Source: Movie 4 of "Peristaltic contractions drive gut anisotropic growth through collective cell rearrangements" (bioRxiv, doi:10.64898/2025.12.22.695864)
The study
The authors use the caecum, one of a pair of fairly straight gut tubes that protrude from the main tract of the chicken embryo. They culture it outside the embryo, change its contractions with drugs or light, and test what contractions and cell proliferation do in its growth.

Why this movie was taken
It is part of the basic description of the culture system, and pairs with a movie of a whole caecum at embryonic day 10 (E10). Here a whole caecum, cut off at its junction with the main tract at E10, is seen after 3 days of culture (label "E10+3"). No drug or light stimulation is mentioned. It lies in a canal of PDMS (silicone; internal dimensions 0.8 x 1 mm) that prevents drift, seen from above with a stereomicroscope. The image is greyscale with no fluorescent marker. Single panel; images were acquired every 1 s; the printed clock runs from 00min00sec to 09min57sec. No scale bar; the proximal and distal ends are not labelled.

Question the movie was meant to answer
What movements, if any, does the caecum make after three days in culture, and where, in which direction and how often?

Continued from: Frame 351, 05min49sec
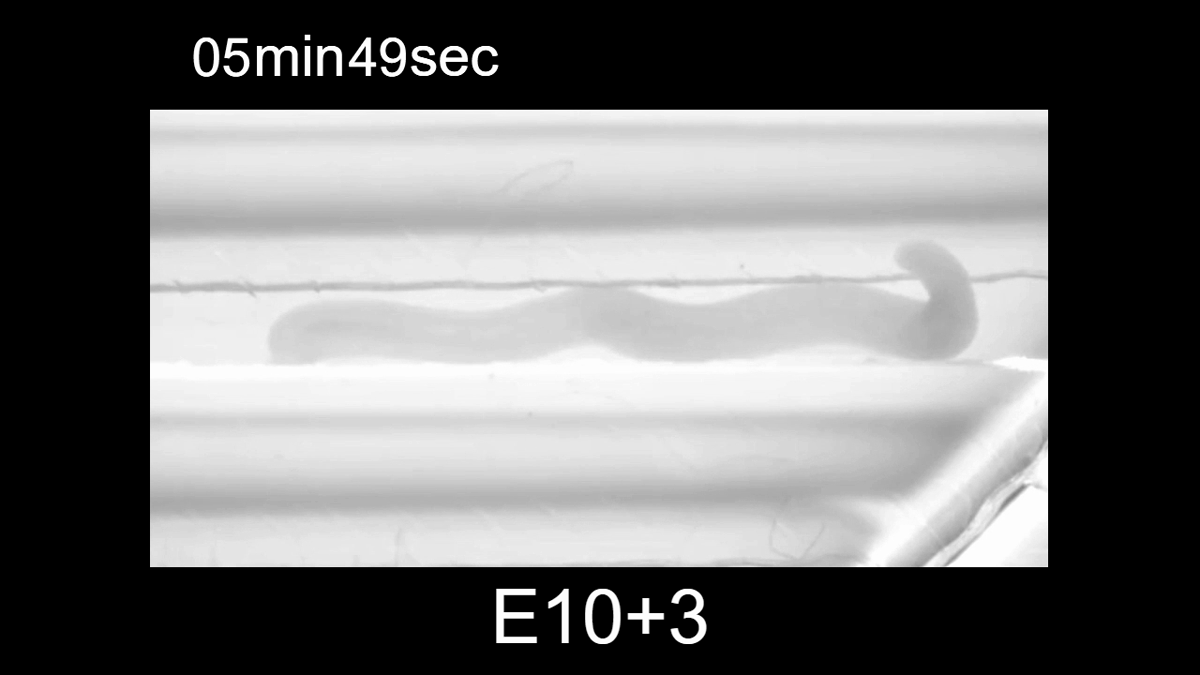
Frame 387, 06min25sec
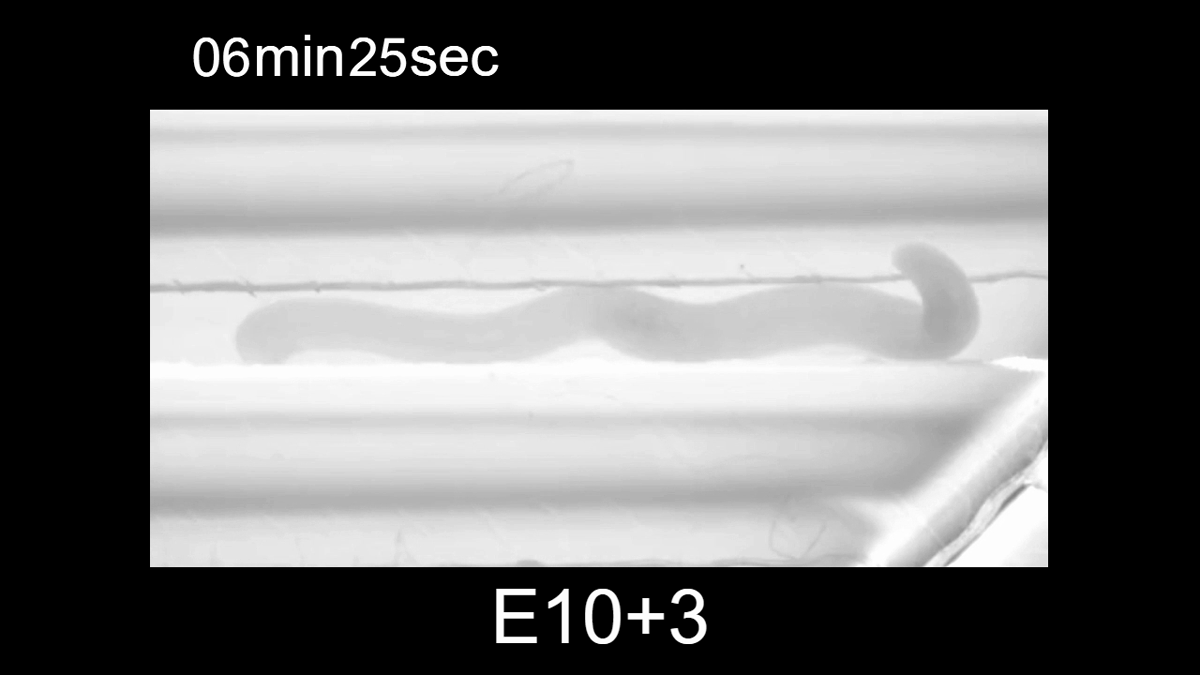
The caecum now sends a contraction the other way, from the straight half through the middle and into the hooked half. The straight half is quiet until about 6 min 10 sec. By 6 min 13 sec the dark material near its tip has been gathered into a compact patch moving inward, and the free end has begun to extend. The patch runs over two tube widths to the edge of the middle by 6 min 19 sec, then just over one more into the hooked half by 6 min 25 sec. A slim ring follows close behind it, as circular muscle contracts behind the content it pushes. The free end has by then pushed out by more than half a tube width, in two steps: a second extension at about 6 min 23 sec suggests a second squeeze starting behind the first.

The hook barely moves, but the narrowing that began in its arm has crept through the bend and toward the shaft. Both ends are therefore active at once, as they were in the first two minutes. Waves can start at either end, so no single site paces the organ.

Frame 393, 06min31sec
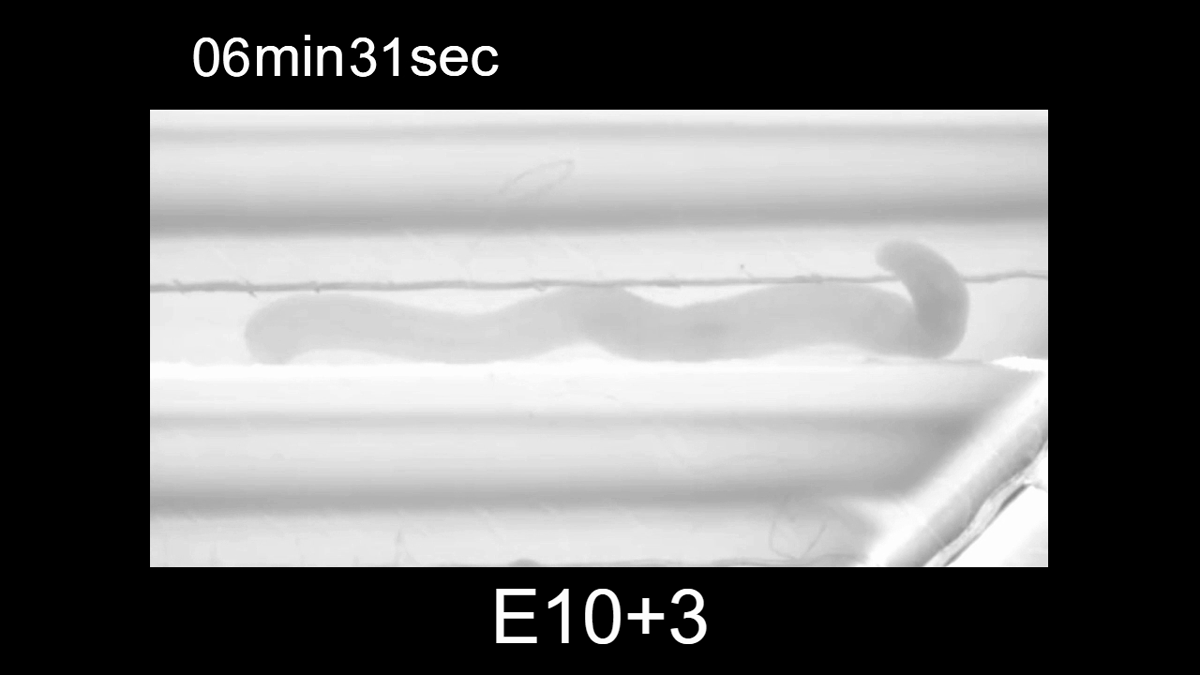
The wave from the straight half enters the hooked half and slows sharply, as the first inward wave did after crossing the middle. Its dark patch covers about one tube width in six seconds, with steps shrinking from nearly half a width to about a fifth, and looks fainter and longer by 6 min 31 sec. The slim ring behind it is as deep as before, so the squeeze is not visibly weakening. Slower conduction in the circular muscle of this half is more likely, since waves change speed at the same place in both directions.

Both ends draw toward a nearly fixed middle. The straight free end recoils as muscle there relaxes, while the second squeeze behind it runs inward. The hook moves in by about a fifth of a tube width, fastest between 6 min 27 and 6 min 29 sec, just as the ring crosses the middle. The same inward dip accompanied earlier crossings, so contraction at the middle probably pulls on the whole hooked half.

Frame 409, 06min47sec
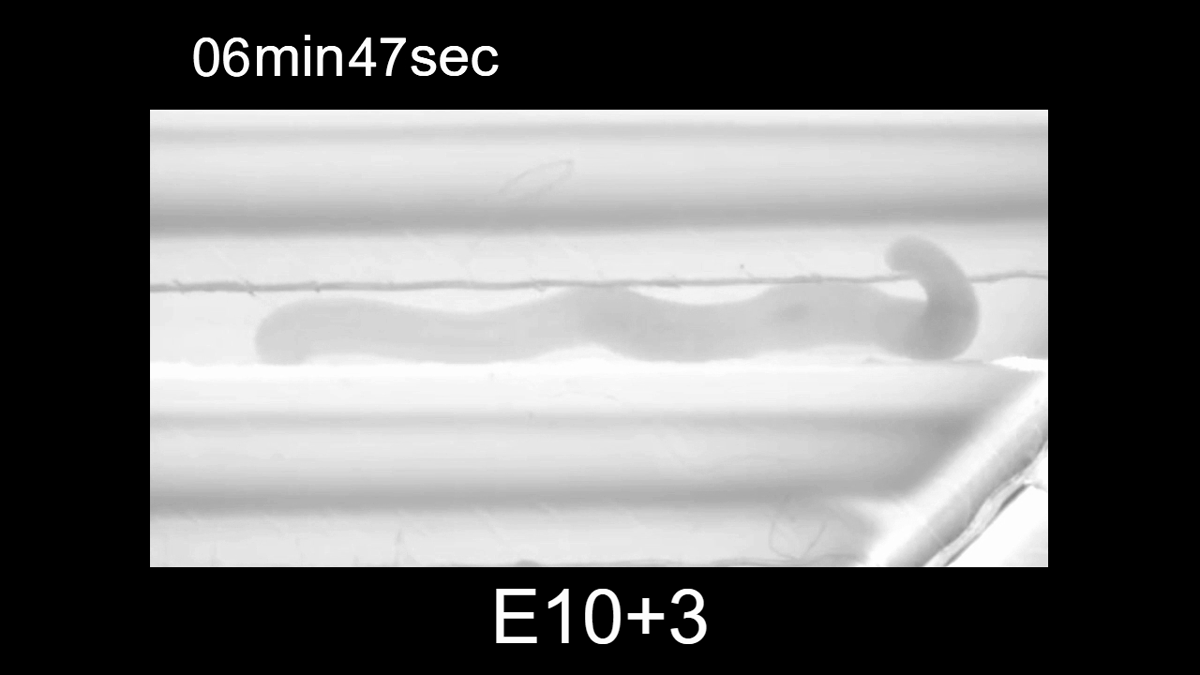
The wave from the straight half keeps travelling toward the hook at its slower pace. Its dark patch becomes compact by 6 min 39 sec and covers a little over one tube width in 16 seconds, slowing from nearly half a width in the first four seconds to about a fifth in later steps. The wall dent advances with it and the slim ring follows, so excitation of circular muscle is still passing from segment to segment.

Behind it the straight half fires again. The free end re-extends by about a quarter of a width at about 6 min 35 sec, and a slim ring runs inward. Both this ring and the one that began near 6 min 23 sec fade around the near edge of the middle. They follow about ten seconds apart, so the tissue ahead had probably not recovered from the first wave.

The hook shifts slightly outward, and the shaft beside it slims before the patch arrives. This continues the slow narrowing that came down the arm, so a separate contraction is probably entering the shaft from the hook, and the two waves may yet meet.

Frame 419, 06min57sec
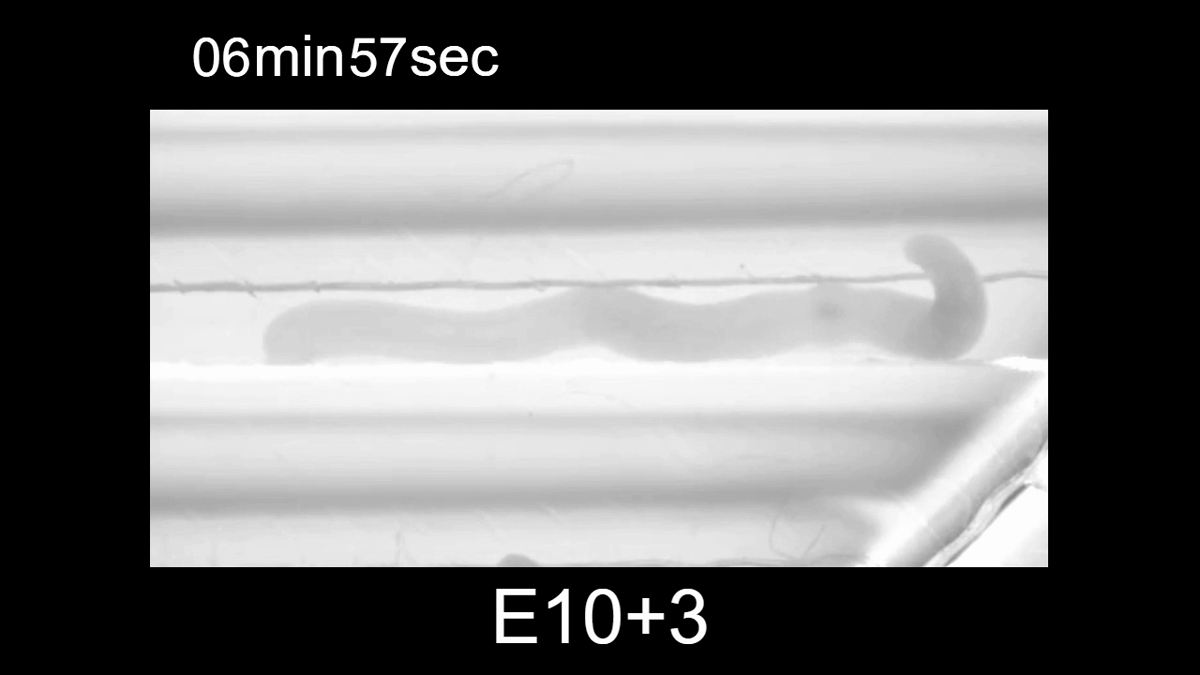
The wave from the straight half and the slower contraction from the hook now close on each other. The dark patch covers a little over half a tube width in ten seconds, with two-second steps shrinking to under a tenth of a width. The narrowed stretch beside the hook advances about a third of a width toward it, without carrying a dark patch of its own. By 6 min 57 sec the wall is narrowed on both sides and bulges around the patch, which has become rounder and darker, exactly as content would if trapped between two squeezes. The same picture preceded the meeting at about 1 min 52 sec.

The bend shifts outward about a tenth of a width, as expected if the shaft beside it is squeezed and lengthened. The hook's tip moves more than twice as far, so the arm uncurls, probably because the contraction has left it. The straight half shortens slightly, as if still relaxing.

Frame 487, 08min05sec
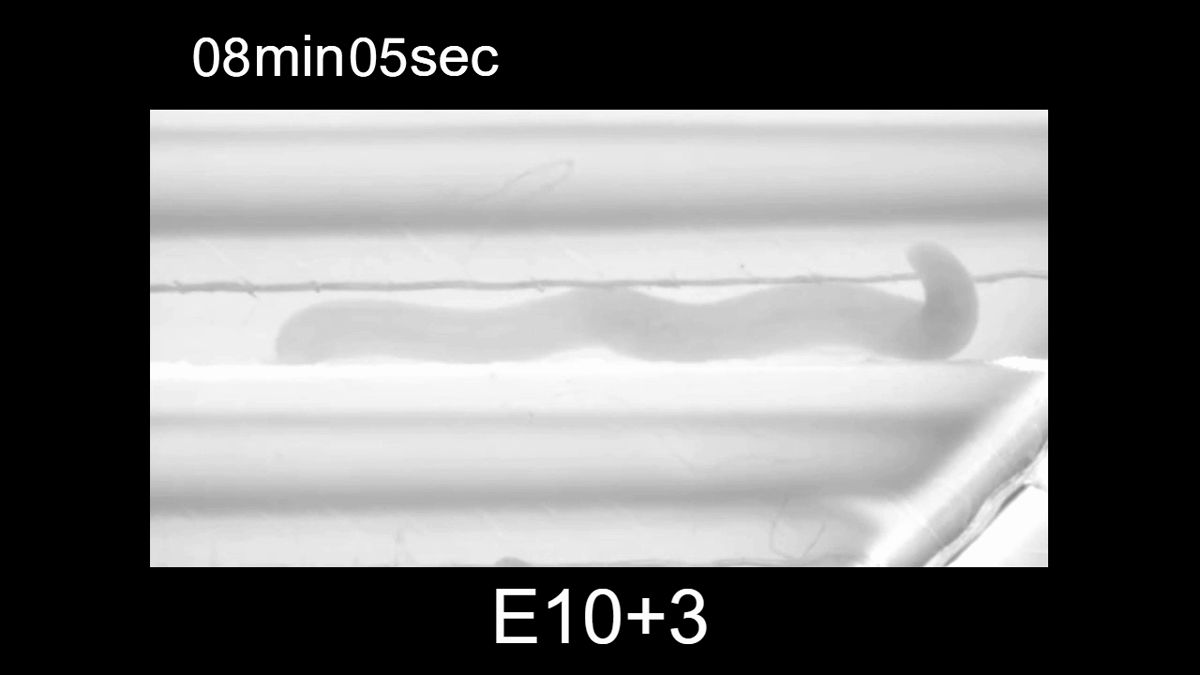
The wave from the straight half ends at about 7 min 00 sec, where it meets the contraction from the hook, and the caecum becomes quiet. Both narrowed fronts stop at the same place, a good tube width short of the bend. The trapped patch loses its compact shape within a few seconds and spreads to both sides, and the wall smooths by 7 min 07 sec. Mutual cancellation, each wave meeting muscle that has just contracted, is more likely than a wave dying on its own, as at 1 min 52 sec. A faint lengthwise streak stays where the waves met, probably the relaxed content.

Both ends then creep inward, the straight end by about a fifth of a tube width and the bend by about as much, with most of the movement before about 7 min 43 sec. Slow loss of muscle tone and elastic recoil probably shorten the tube nearly to its starting length. The broad undulations and hook persist, so they are resting shape and not contraction rings.

No new wave starts in the straight half for about 90 seconds after its last squeeze near 6 min 35 sec, so its starts are not strictly periodic.

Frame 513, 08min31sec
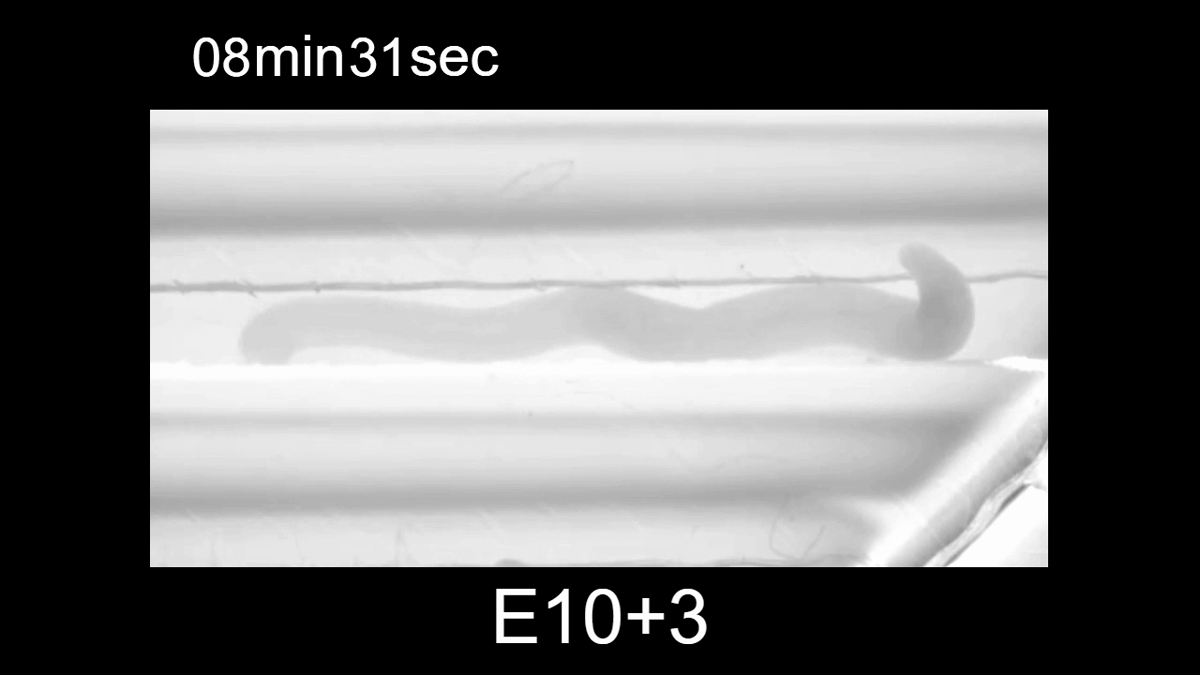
The caecum ends its quiet phase with two contractions, both in the straight half. The free end pushes out by just over half a tube width within four seconds, by 8 min 09 sec, and a slim ring runs inward behind it, as expected if circular muscle squeezes it lengthwise. The hook is still beforehand, so nothing visible arrives from that side. The free end recoils by about a third of a width as the muscle relaxes.

The first wave crosses the middle at about 8 min 23 sec. Its ring continues into the hooked half, where the dip sharpens by 8 min 27 sec, and it slows there as earlier inward waves did. No compact dark patch travels with it through the straight half, because the dark material lies parked in the hooked half. The hook draws slightly inward at the crossing.

In the last four seconds the free end re-extends by about a third of a width, a second squeeze. Two starts about 24 seconds apart, after a long pause, make the rhythm irregular rather than merely slow.

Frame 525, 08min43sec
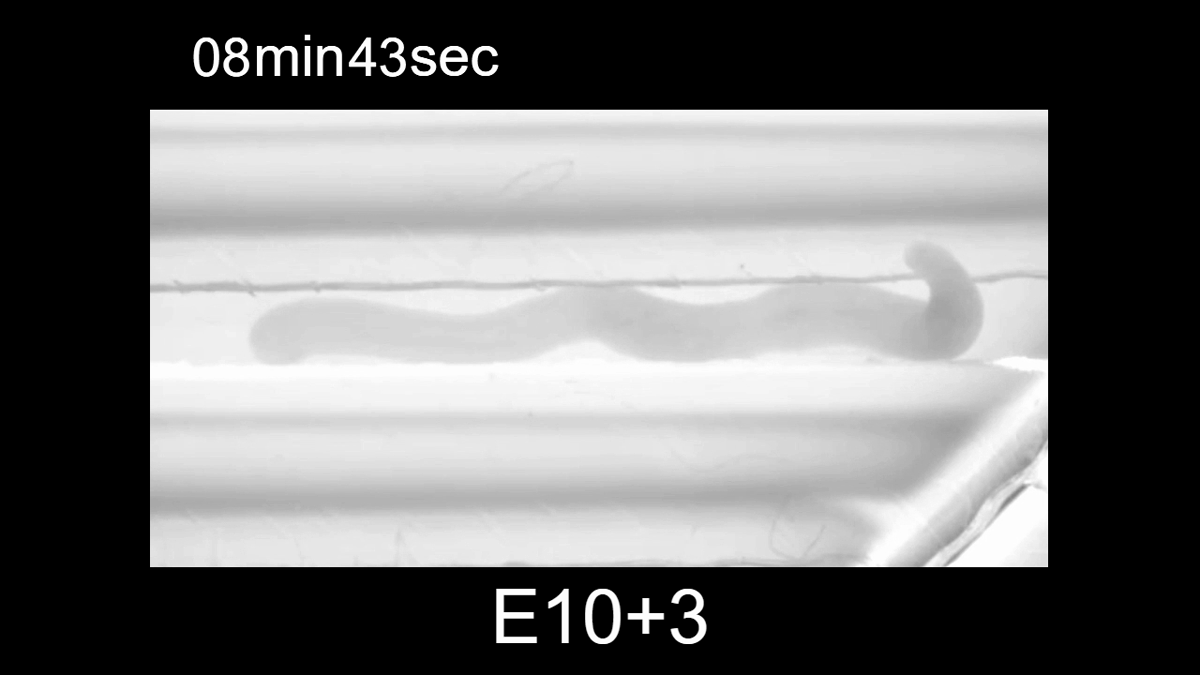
The caecum carries two inward waves at once. The first, begun near 8 min 06 sec, advances about one tube width through the hooked half as a migrating dip, with a faint dark streak ahead of it. Its ring narrows the wall about as much as the 6 min 25 sec wave did, so the missing dark patch reflects where the content lies, not a weak squeeze. The pace is again under a tenth of a width per second, fitting slow conduction in this half.

The second squeeze of the straight half also travels: its slim ring runs inward and reaches the near edge of the middle by about 8 min 43 sec. The free end extends marginally until 8 min 33 sec, then recoils by roughly a fifth of a tube width overall, as expected when circular muscle releases.

The bend creeps outward by less than a fifth of a width, carrying the arm with it, probably because squeezed wall or fluid pushes it. The arm begins to narrow near its tip at the end, perhaps a contraction of its own.

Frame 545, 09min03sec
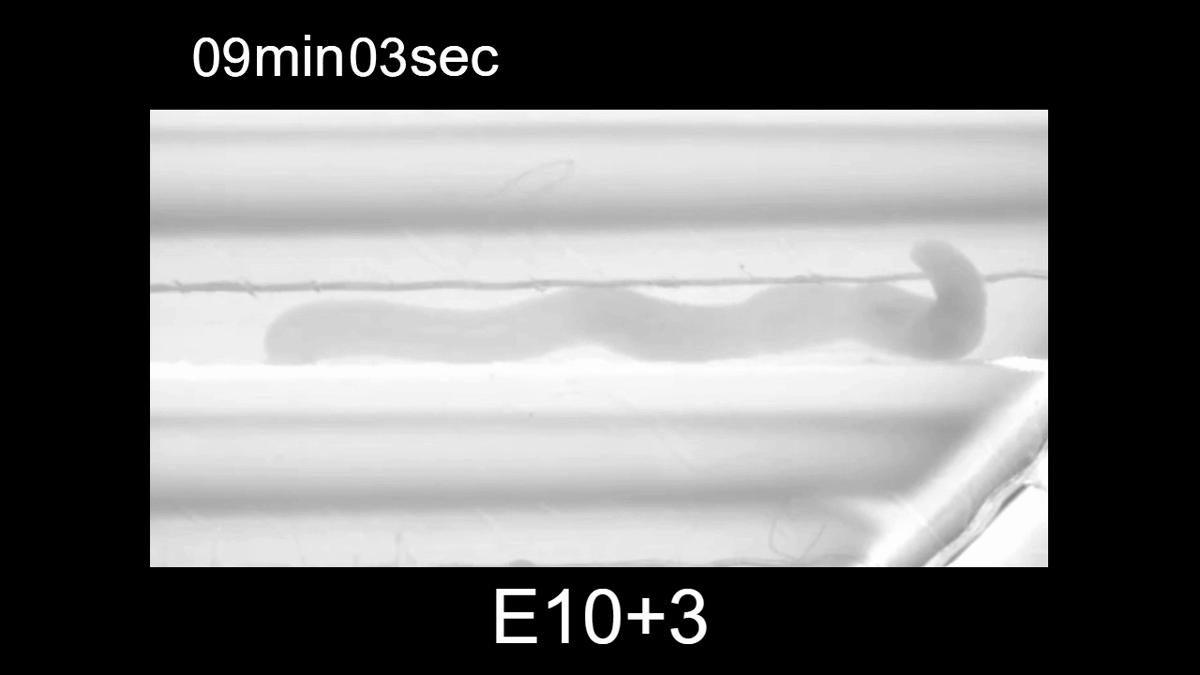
The caecum carries its first inward wave almost to the hook, farther than the 6 min 25 sec wave got, while the second follows about 20 seconds behind. The dark streak left in the hooked half is gathered into a distinct patch by about 8 min 53 sec and pushed somewhat over one tube width, ending beside the bend. The narrowed wall lies behind the patch, which fits luminal content driven ahead of a ring of circular muscle, though bunched mucosa could add to it. The second ring crosses the middle at about 8 min 47 sec, and it forms the dip that now moves hookward behind. The first wave had cleared the path about 24 seconds earlier, so muscle here recovers within that time.

The straight free end recoils by about a quarter width, fastest at first, then creeps, as relaxing muscle would. The bend draws in briefly as the second ring crosses the middle, then shifts outward. The arm narrows from near its tip toward the bend between about 8 min 45 sec and 9 min 02 sec. A slow local contraction is probably running down it toward the arriving wave.

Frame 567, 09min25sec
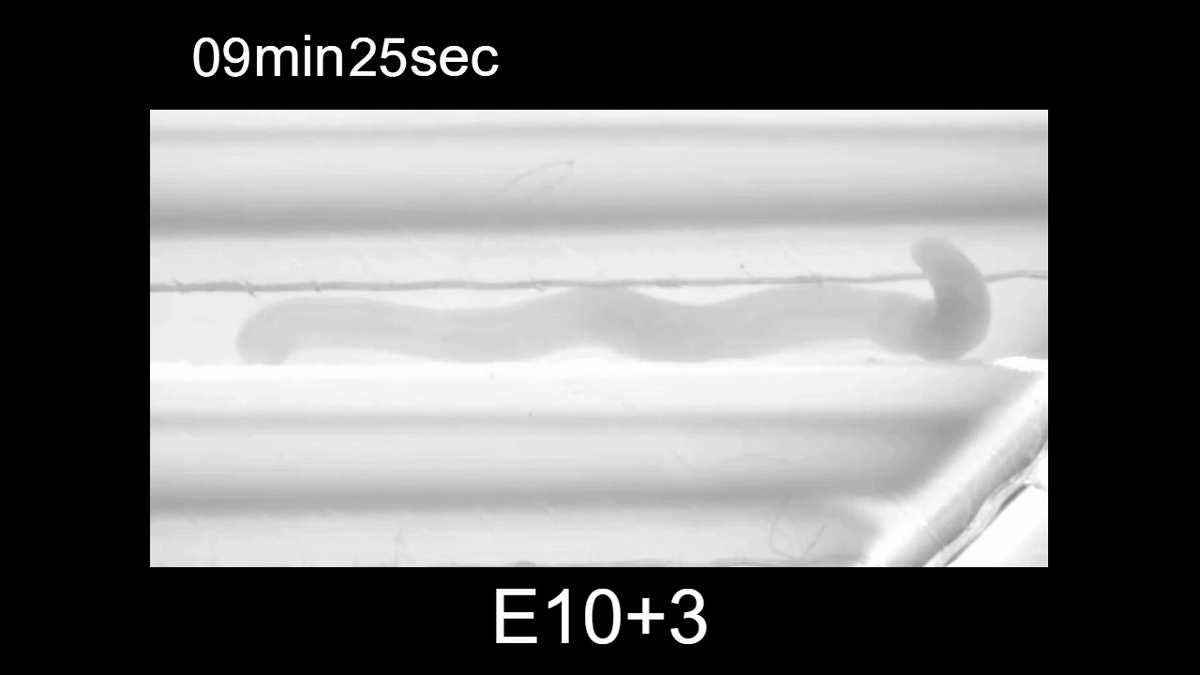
The caecum's first inward wave reaches the bend of the hook, the second closes up behind it, and the straight half then fires again. The dark patch beside the bend closes the remaining gap and merges with it by about 9 min 11 sec. The second slim ring advances along the shaft to within about a tube width of the bend, leaving the shaft paler as content is pushed hookward. The bend looks darker and shifts outward only slightly. This is the first inward wave in the recording to get that far, though overlapping tissue also darkens the bend. The contraction that came down the arm arrives there at about the same time, so the opposing fronts may again have met.

The straight free end creeps slightly inward until 9 min 19 sec, then extends by about half a width, mostly in the last four seconds, as the segment behind it slims. Circular muscle has contracted there again, about 50 seconds after the previous squeeze. No wave arrives from the middle, so a local start near the free end is likely, as with the two squeezes before it.

